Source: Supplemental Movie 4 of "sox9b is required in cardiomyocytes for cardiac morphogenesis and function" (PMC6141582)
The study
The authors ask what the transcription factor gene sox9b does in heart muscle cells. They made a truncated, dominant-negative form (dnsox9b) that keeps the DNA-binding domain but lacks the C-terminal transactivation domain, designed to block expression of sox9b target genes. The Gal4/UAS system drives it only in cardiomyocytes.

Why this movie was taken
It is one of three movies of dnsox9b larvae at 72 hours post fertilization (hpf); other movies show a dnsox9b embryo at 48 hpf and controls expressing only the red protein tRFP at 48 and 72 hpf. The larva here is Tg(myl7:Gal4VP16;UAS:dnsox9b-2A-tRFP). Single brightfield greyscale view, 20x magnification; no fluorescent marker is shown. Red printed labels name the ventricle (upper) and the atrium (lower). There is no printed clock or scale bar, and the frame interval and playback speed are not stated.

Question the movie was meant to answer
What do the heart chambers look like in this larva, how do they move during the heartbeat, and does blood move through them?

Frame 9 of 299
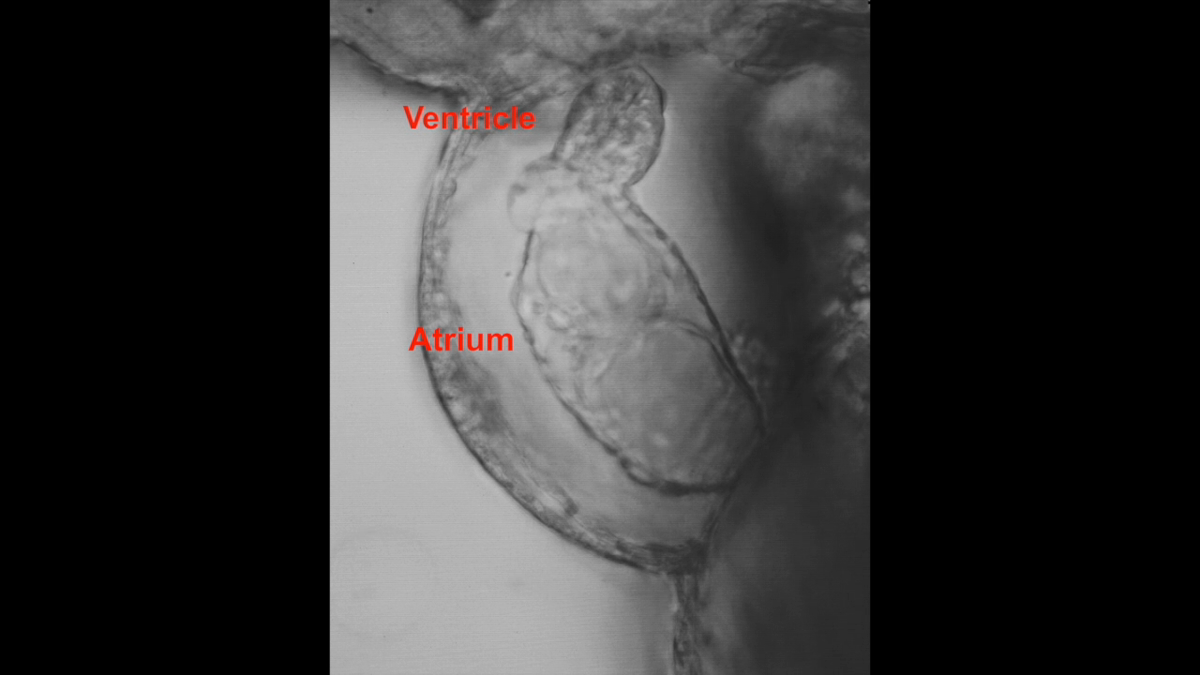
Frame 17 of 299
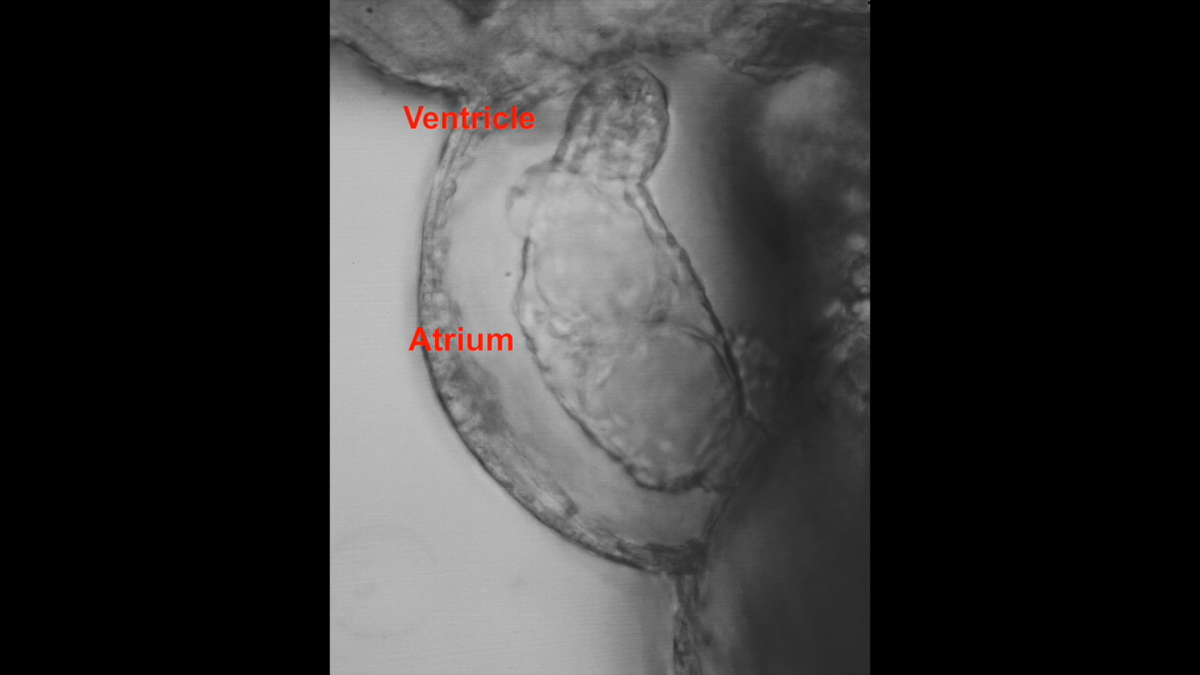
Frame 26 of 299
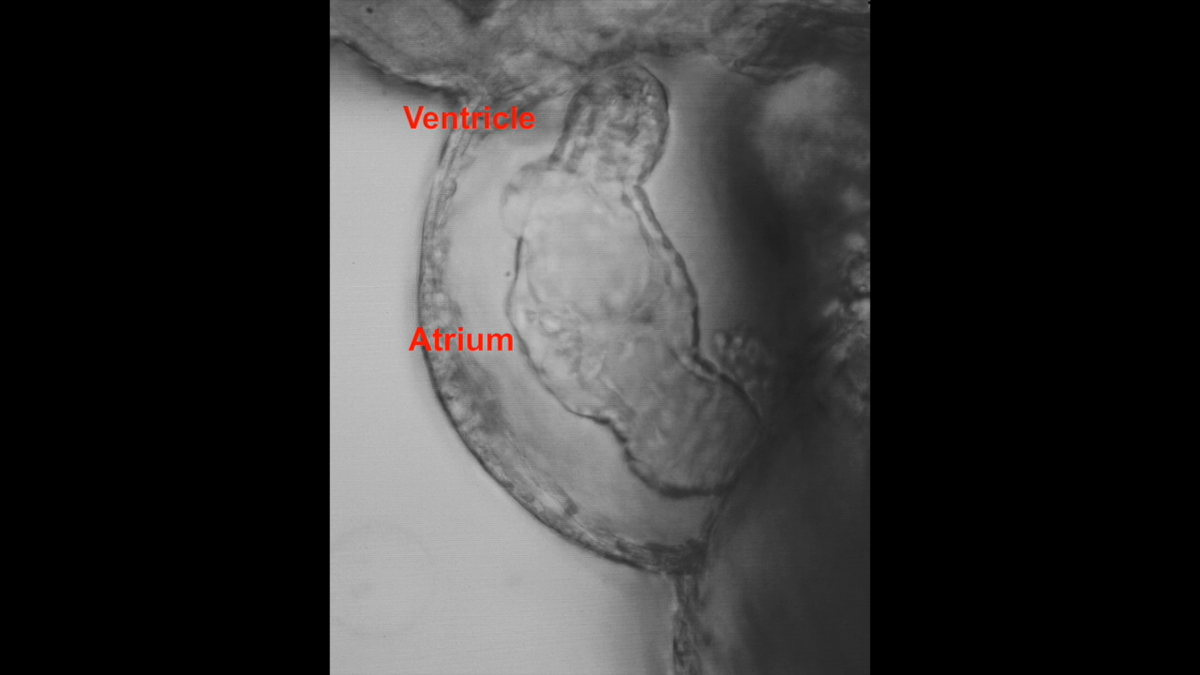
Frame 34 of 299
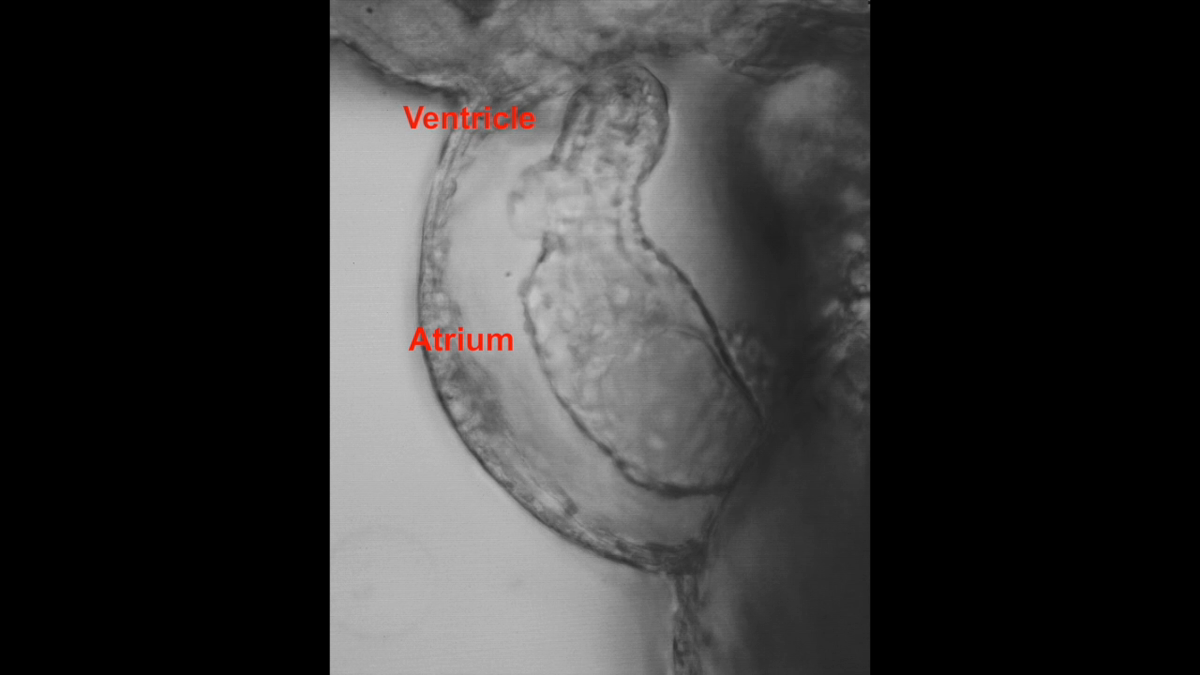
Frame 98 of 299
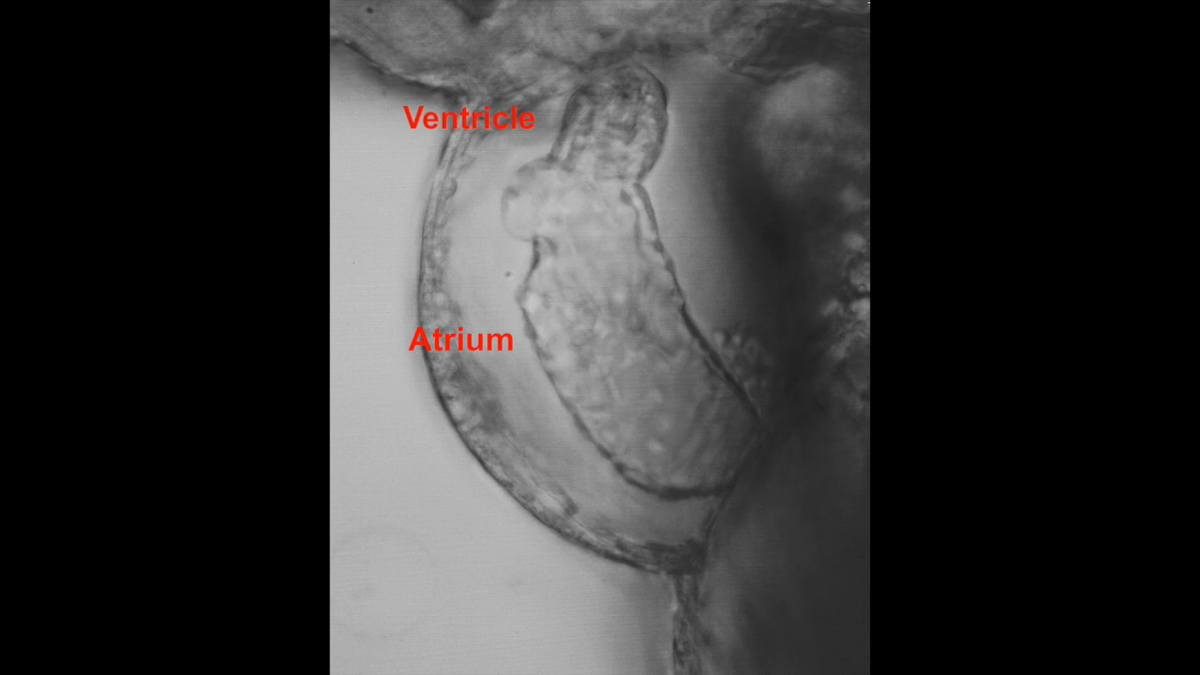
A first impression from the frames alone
The ventricle intermittently fails to answer an unbroken atrial rhythm. Seen: the atrium contracts in an ordered ring every beat, but the ventricle stays wide and relaxed through one whole atrial cycle at the start (until about frame 43) and again after the squeeze near frame 225 (until about frame 256). The background does not mention rhythm. Inference: intermittent block at the canal in a heart where only cardiomyocytes express dnsox9b; stretch, edema, anaesthetic or failing ventricular muscle could do the same.

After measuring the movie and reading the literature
Ventricle sometimes skips a beat the atrium makes
In two of four filmed fish whose heart muscle carries a sox9b-blocking protein, but in neither of two control fish, the ventricle sometimes fails to answer a steady atrial beat, and in both fish it answers later just before it skips; why this happens was not tested.

The test that would settle mechanism, calcium or voltage imaging of both chambers, cannot be run on these movies, and dropped beats occur in only two of four dnsox9b fish. What follows is mechanical timing.

A larval zebrafish heart should beat as a pair: each atrial squeeze answered by one ventricular squeeze. In this larva, atrial waves reach the canal every 30-35 frames without a gap, but two of nine assessable waves, the first and the eighth, get no ventricular contraction (kymographs; frames). Frames are not duplicated or looped. One correction: when the blocked waves arrive the ventricle is still partly contracted, about 90 pixels wide rather than 97-100, and only then relaxes.

Between the missed beats the delay from canal to ventricle grows from 9.9 to 12.4 frames, and from lower atrium to ventricular apex from 17 to 22. This is Wenckebach-like but not textbook: the rise is small, comes mostly late as atrial intervals shorten, and the first beats dip in some of nine region pairs. A slight wall movement after blocked waves is not excluded. The beat after the second pause starts almost with the canal squeeze, with reversed wall order: probably one escape beat.

The 48 hpf dnsox9b embryo drops every third beat, three of eight waves, with delay rising from about 33.6 to 37 frames in both complete pairs. The other two 72 hpf dnsox9b larvae conduct 1:1, one with a single irregular cycle. Both controls are 1:1 (25 of 25 beats). Two of four against none of two has a chance probability of 0.4, so a link to genotype is suggested, not shown.

Growing delay, blocked waves reaching an unrecovered ventricle, and full-size neighbouring contractions favour conduction or recovery failure over simple muscle failure, despite damaged myofibrils. Canal slowing and long ventricular refractoriness cannot be separated. Heart failure and tricaine remain possible causes; two very edematous larvae conduct normally, which argues against edema alone.

The paper says controls beat regularly, describes dnsox9b contraction as a wave from atrium to ventricle, plots one heart rate (Fig 3), and reports no block in the text searched; Fig 2 and the supplement text give no timing. Reduced nkx2.5 is a lead only. AV block is known in popdc1 zebrafish. This is a new case of a known kind, worth chamber-resolved calcium imaging in more siblings, with and without anaesthetic.

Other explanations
1. Contractile failure (impulse arrives, ventricle does not contract), about 0.15. For: disrupted myofibrils (Fig 2g,h), weak ventricle (Fig 3), possible small movement after blocked waves. Against: delay grows before the drop; neighbouring contractions are full size. Needs calcium imaging; not run.
2. Block secondary to edema, stretch or terminal heart failure (a rival for cause, not rhythm), about 0.5. For: edema and blocked circulation are reported. Against edema alone: Movies 5 and 6 are markedly edematous yet 1:1. Not separable here.
3. Tricaine as sole cause, about 0.15; contributor not excluded. Methods give 0.02% for morphology imaging; use in the functional movies is not stated. Two controls show no block.
4. Splicing, looping or drift, about 0.01.
5. For the beat at about 260 only: a very late response to the wave at 226 (about 0.15; delay would jump from about 12 to 34 frames), or a normally conducted beat (about 0.15; lag of 1.5 and reversed wall order argue against).

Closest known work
NEAREST OPENED: PMC10969970 (popdc1 zebrafish): AV block in a zebrafish mutant, 2:1 in adult isolated hearts under 2 Hz pacing or isoproterenol, and an earlier larval report not reproduced. Differs in gene, age and pattern. What is left as new: spontaneous dropped beats with lengthening delay in 2 of 4 dnsox9b movies.
PMC8583368 (rnf2 zebrafish, opened): combined sarcomere and AV-canal/conduction disruption; different gene; passages read do not describe Wenckebach block.
PMC8371477 (conduction review, opened): AV-node cell defects may give variable AV block; passages read do not mention sox9.
PMC6141582 (source, opened): same movies, block not reported in the text searched.
PMC4001877 (abstract only): mouse Nkx2-5 heterozygotes have slowed AV conduction; a lead for mechanism because dnsox9b lowers nkx2.5.
PMC6243390 (abstract only): terfenadine causes AV block in zebrafish larvae.
No paper linking sox9/sox9b in heart muscle to AV block found in nine searches (39 and their results), which cover open PubMed Central titles and abstracts only.

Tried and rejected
Repeated or looped frames: rejected. Weak beat misread as absent: chamber width, apex texture and bright-spot signals all lack the beat; the left-wall region alone crosses threshold at 12.1, when the right wall moves outward and the width grows, so I read it as shift or relaxation, not contraction. Single-region lag artefact: nine region pairs; the late rise persists in all, the early beats do not rise in all. Movie 3: a lower-atrium region with two threshold crossings per cycle gave spurious lags near 25 and was set aside; the other two regions agree on shorter then longer lag. Movie 6: 12 against 11 crossings comes from a brief re-crossing at 218.9-222.6; kymograph is 1:1. Movie 5's irregular cycle near frame 88 is unresolved and not counted. Times are in frames because the interval is unstated.

